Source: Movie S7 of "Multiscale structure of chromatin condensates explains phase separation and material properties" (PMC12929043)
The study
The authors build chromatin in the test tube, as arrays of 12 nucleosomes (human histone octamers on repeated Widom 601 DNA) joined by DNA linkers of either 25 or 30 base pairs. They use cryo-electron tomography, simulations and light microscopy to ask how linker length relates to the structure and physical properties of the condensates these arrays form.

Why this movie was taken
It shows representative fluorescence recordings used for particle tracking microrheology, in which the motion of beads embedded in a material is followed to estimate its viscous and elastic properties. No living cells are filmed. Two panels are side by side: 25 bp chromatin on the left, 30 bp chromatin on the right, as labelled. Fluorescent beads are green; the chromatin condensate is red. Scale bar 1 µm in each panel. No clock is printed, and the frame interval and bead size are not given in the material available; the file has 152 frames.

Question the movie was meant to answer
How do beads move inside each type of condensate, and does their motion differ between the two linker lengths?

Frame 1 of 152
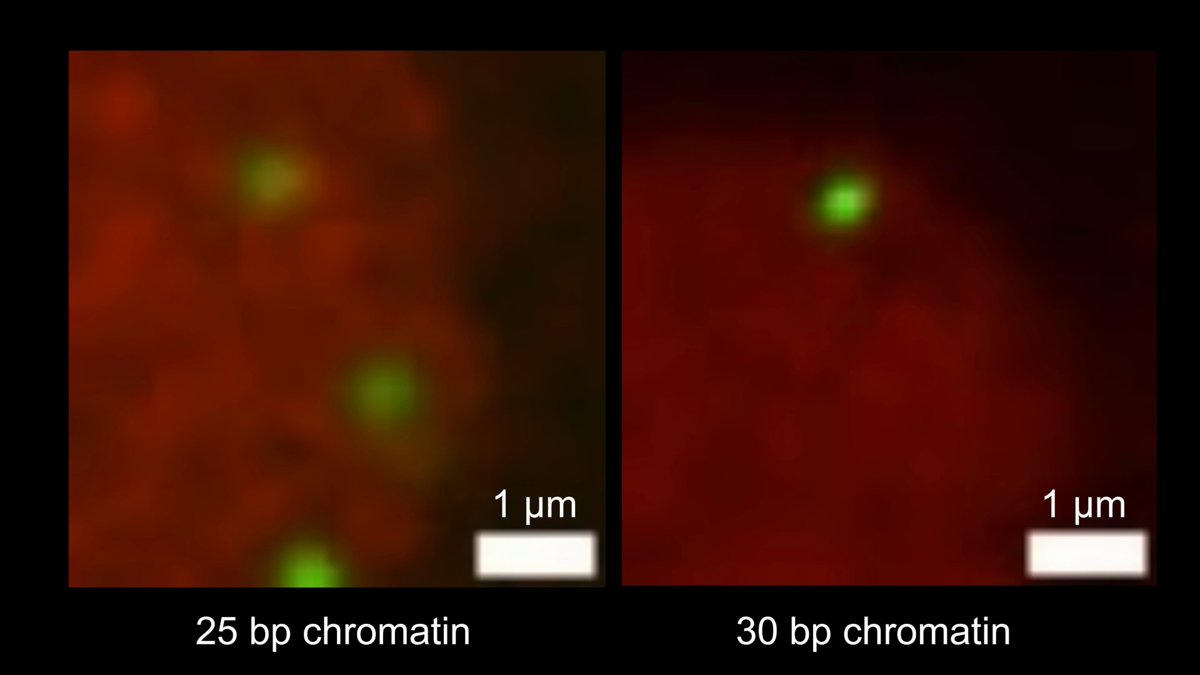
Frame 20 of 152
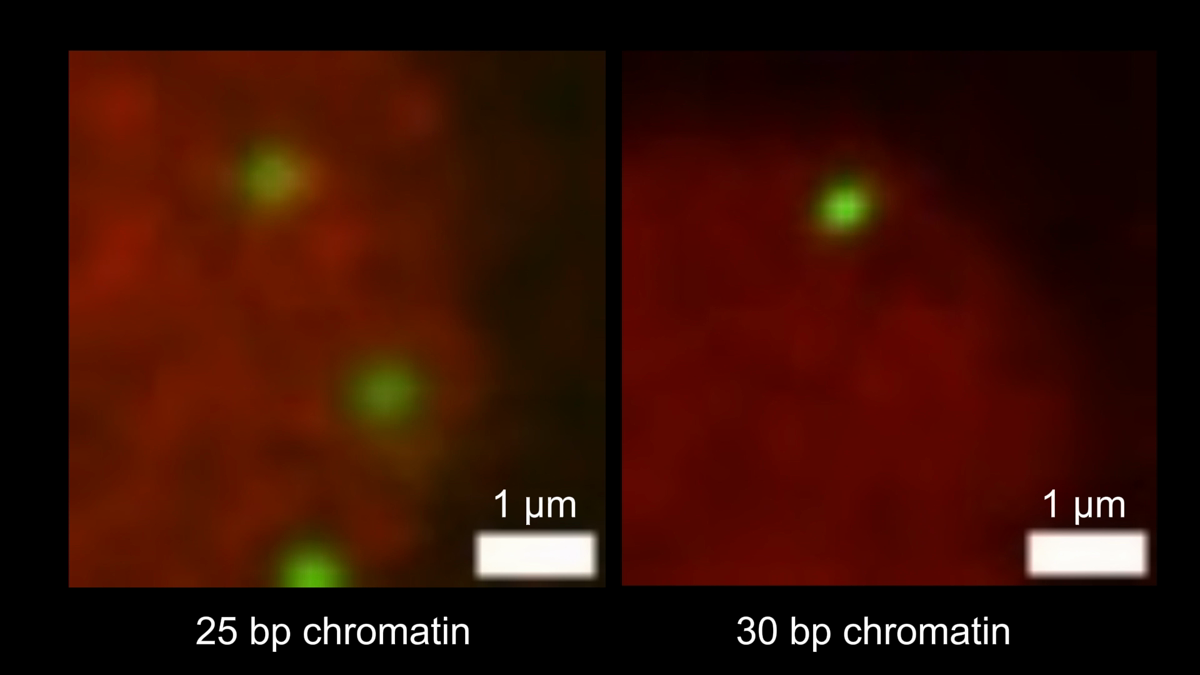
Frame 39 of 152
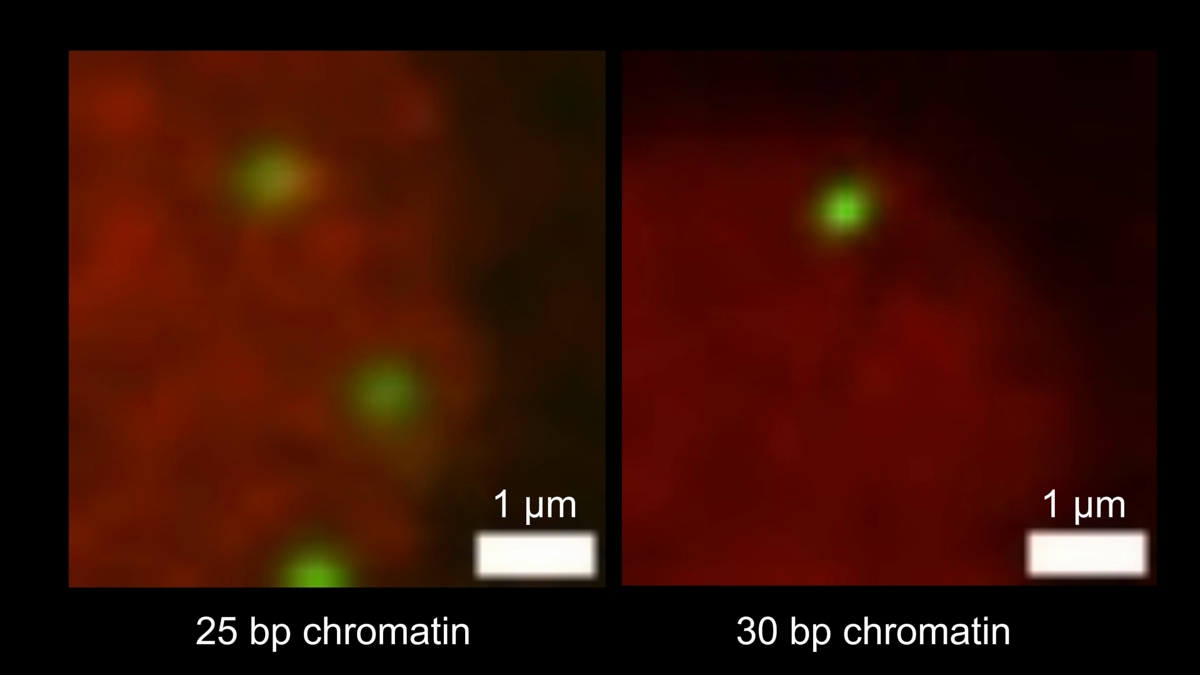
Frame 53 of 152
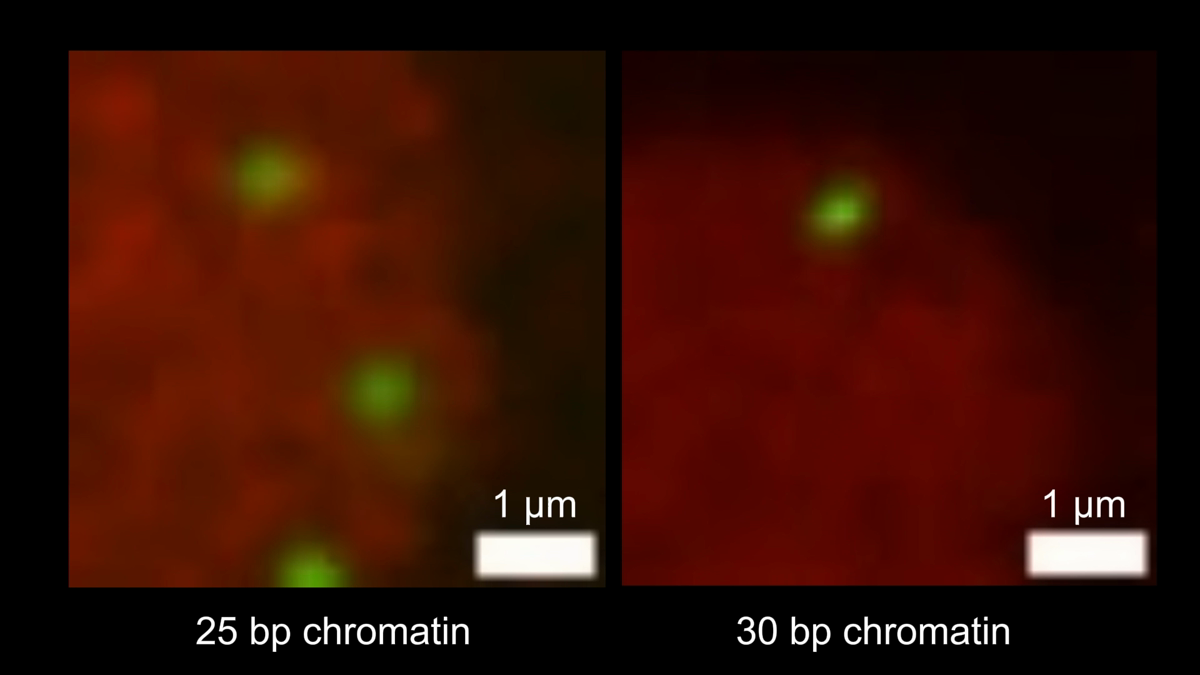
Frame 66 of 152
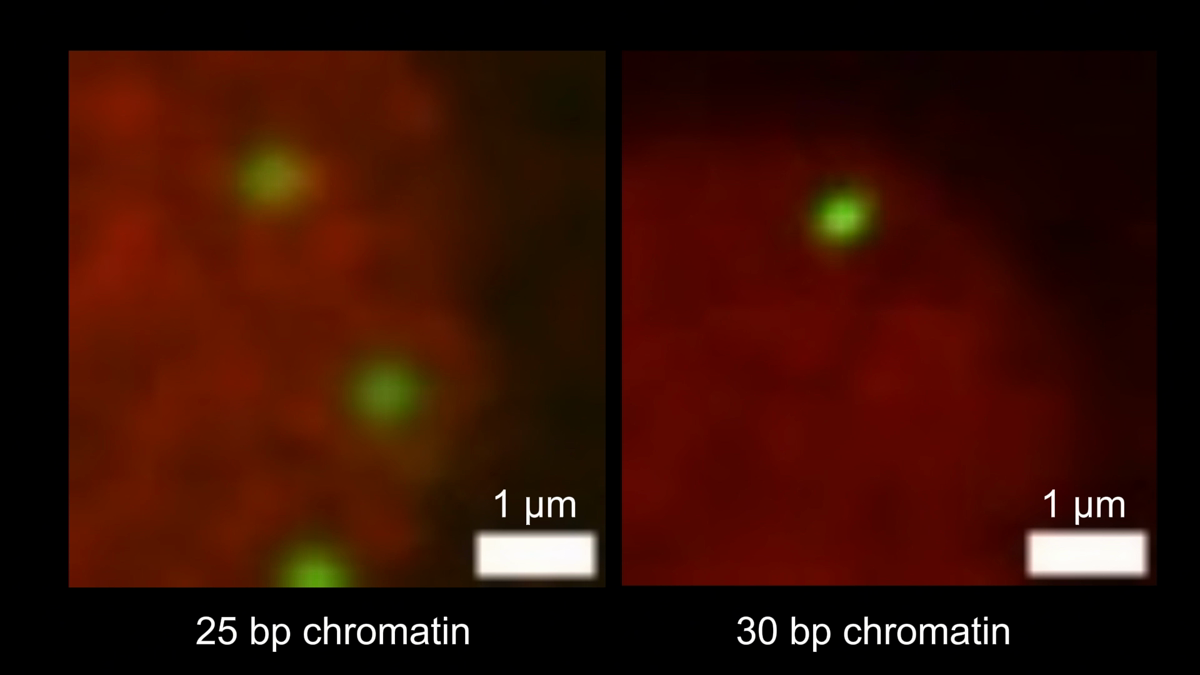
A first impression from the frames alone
The 30 bp bead's mean squared displacement grows steadily with lag, while relative motion of the 25 bp beads stays flat. By the measurements in the notes, the 30 bp mean squared displacement (MSD) is about 350, 1,700 and 6,600 nm² at 1, 10 and 40 frames. Those values fit a line of about 150-165 nm² per frame plus an offset of about 200 nm². Extended to 151 frames, the line predicts a typical net displacement near 155-160 nm, about what the bead shows, so steady drift is not needed to explain the end position. The 25 bp relative motion stays at 240-310 nm² out to 80 frames. The difference is far above localization noise and fits array contacts that release a bead in one material and cage it in the other. It is one 30 bp trajectory beside a rim, and slow random stage wander could mimic diffusion.

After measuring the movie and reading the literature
Bead wanders in 30-bp chromatin, not in 25-bp
In this one movie the only bead in 30 bp chromatin diffuses, while the two whole beads in 25 bp chromatin keep their spacing almost to tracking error, a contrast the paper already plots from many beads.

Two tests that would settle the cause cannot be run: there is no fixed bead in either recording, and the 30 bp panel has only one bead. What follows concerns one bead in 30 bp chromatin and two whole beads in 25 bp chromatin, in one recording each.

The contrast itself is real. The 30 bp bead's mean squared displacement climbs from 303 nm² at one frame to 5,875 nm² at 40, and simulated free diffusion reproduces the curve and the 176 nm net displacement. The spacing of the two 25 bp beads stays at 281-378 nm² out to 80 frames. Added diffusion of 0.5 nm² per frame per bead would have been seen, injected shifts were recovered, and a second tracker agrees.

Flat is not perfect. One-frame spacing changes are smaller than in shuffled data, spacing drifts 11.5 nm in y, and a third bead, cut by the frame edge and dimming, shifts 19-26 nm relative to the others in all six fit windows. In the lab frame the 25 bp beads rise to 952-997 nm² at lag 100. These are small beside the roughly 200 nm wander of the 30 bp bead.

The mechanism is untested. A near-floor signal cannot separate an elastic cage from slow flow or a stuck bead. The red chromatin layer appears to be a still image: on the left, texture in a clear strip does not share the beads' 15 nm jitter, and on the right it moves less than 1 nm. The rim thus cannot exclude stage wander for the lone 30 bp bead; slow common motion on the left, at most about 11 nm, makes it unlikely but belongs to another recording.

The paper already shows the contrast: compact versus wandering trajectories and average MSDs in Fig. S11, trapped-bead scatter in Fig. S10 and moduli in Fig. 5. One difference remains. Its free-bead 25 bp average grows with exponent 0.83, to about 5,500 nm² at 1.2 s read by eye; the filmed beads grow by about 60 nm² over 80 frames, and none of 3,000 simulated Brownian pairs at the average mobility was as still. This assumes the 15 ms interval in Methods; a longer one would widen the gap. The trapped-bead MSD in Fig. S10E is nearly flat, but there the trap also confines the bead. Two beads cannot tell sticking from stiff patches.

Other literature covers linker length by FRAP and bead tracking in other nucleosome condensates. No other opened movie contains filmed beads. The finding is real, expected and already plotted, so it scores low.

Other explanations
1. Stage wander in the 30 bp recording (about 10%). The test needed, a fixed bead, cannot be run. The red layer cannot replace it: right red net shift 0.2-0.3 nm (its injected 3 and 5 px shifts read 2.3 and 3.8, so it under-reads by about a quarter), and in a left strip red does not follow the beads' 15 nm common x jitter (slope -0.008; injected 2 px reads 1.97). In the noisier right-edge strip the slope is 0.13. So red is probably a still layer. Against wander: slow common motion on the left is at most about 11 nm per block mean, in a different recording.
2. 25 bp beads stuck to glass or an aggregate (about 25%). For: stiller than Fig. S11C average. Against: wells siliconised and blocked; opposite brightness trends (two beads +40%, one -26%) suggest different depths.
3. Local stiff patch holding these beads more tightly than the bulk (about 15%). No direct evidence.
4. Tracking insensitivity (about 5%). Against: injected shifts recovered.
5. Encoding freezing motion (under 5%). Against: 15 nm shared jitter is visible in the same panel; frame blending could still lower the lag-1 values.

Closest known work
Nearest: PMC12929043 (source, opened): the same contrast from many beads; what is left as new is only that these two filmed beads are stiller than the paper's free-bead average.
PMC12238351 (opened, passages): FRAP recovery rises about 3-fold from 25 to 29 bp linkers; no bead tracking in the passages read.
PMC12884084 (opened, passages): video bead tracking with centre-of-mass drift correction in condensates of single nucleosomes with H3 tail variants, not linker length.
PMC12661029 (opened, passages): optical-tweezer microrheology of 12-mer array droplets with mobile and scaffold fractions, not linker length.
PMC10690152 (search hit, not opened): bead-by-bead heterogeneity in mucus.

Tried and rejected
Red texture as drift reference: rejected, apparently a still layer. Nine-parameter elliptical fits: noisier pair spacing, 505-613 nm², replaced by circular fits. Steady drift of the 30 bp bead: unnecessary. My earlier estimate that the 25 bp stillness needs tens of Pa: withdrawn, since it assumes an elastic cage that is not shown. My earlier statement that pair spacing equals uncorrelated jitter: narrowed, because lag 1 is below the shuffle range and slow trends exist. S6 and S8 as replicates: no bead recordings.

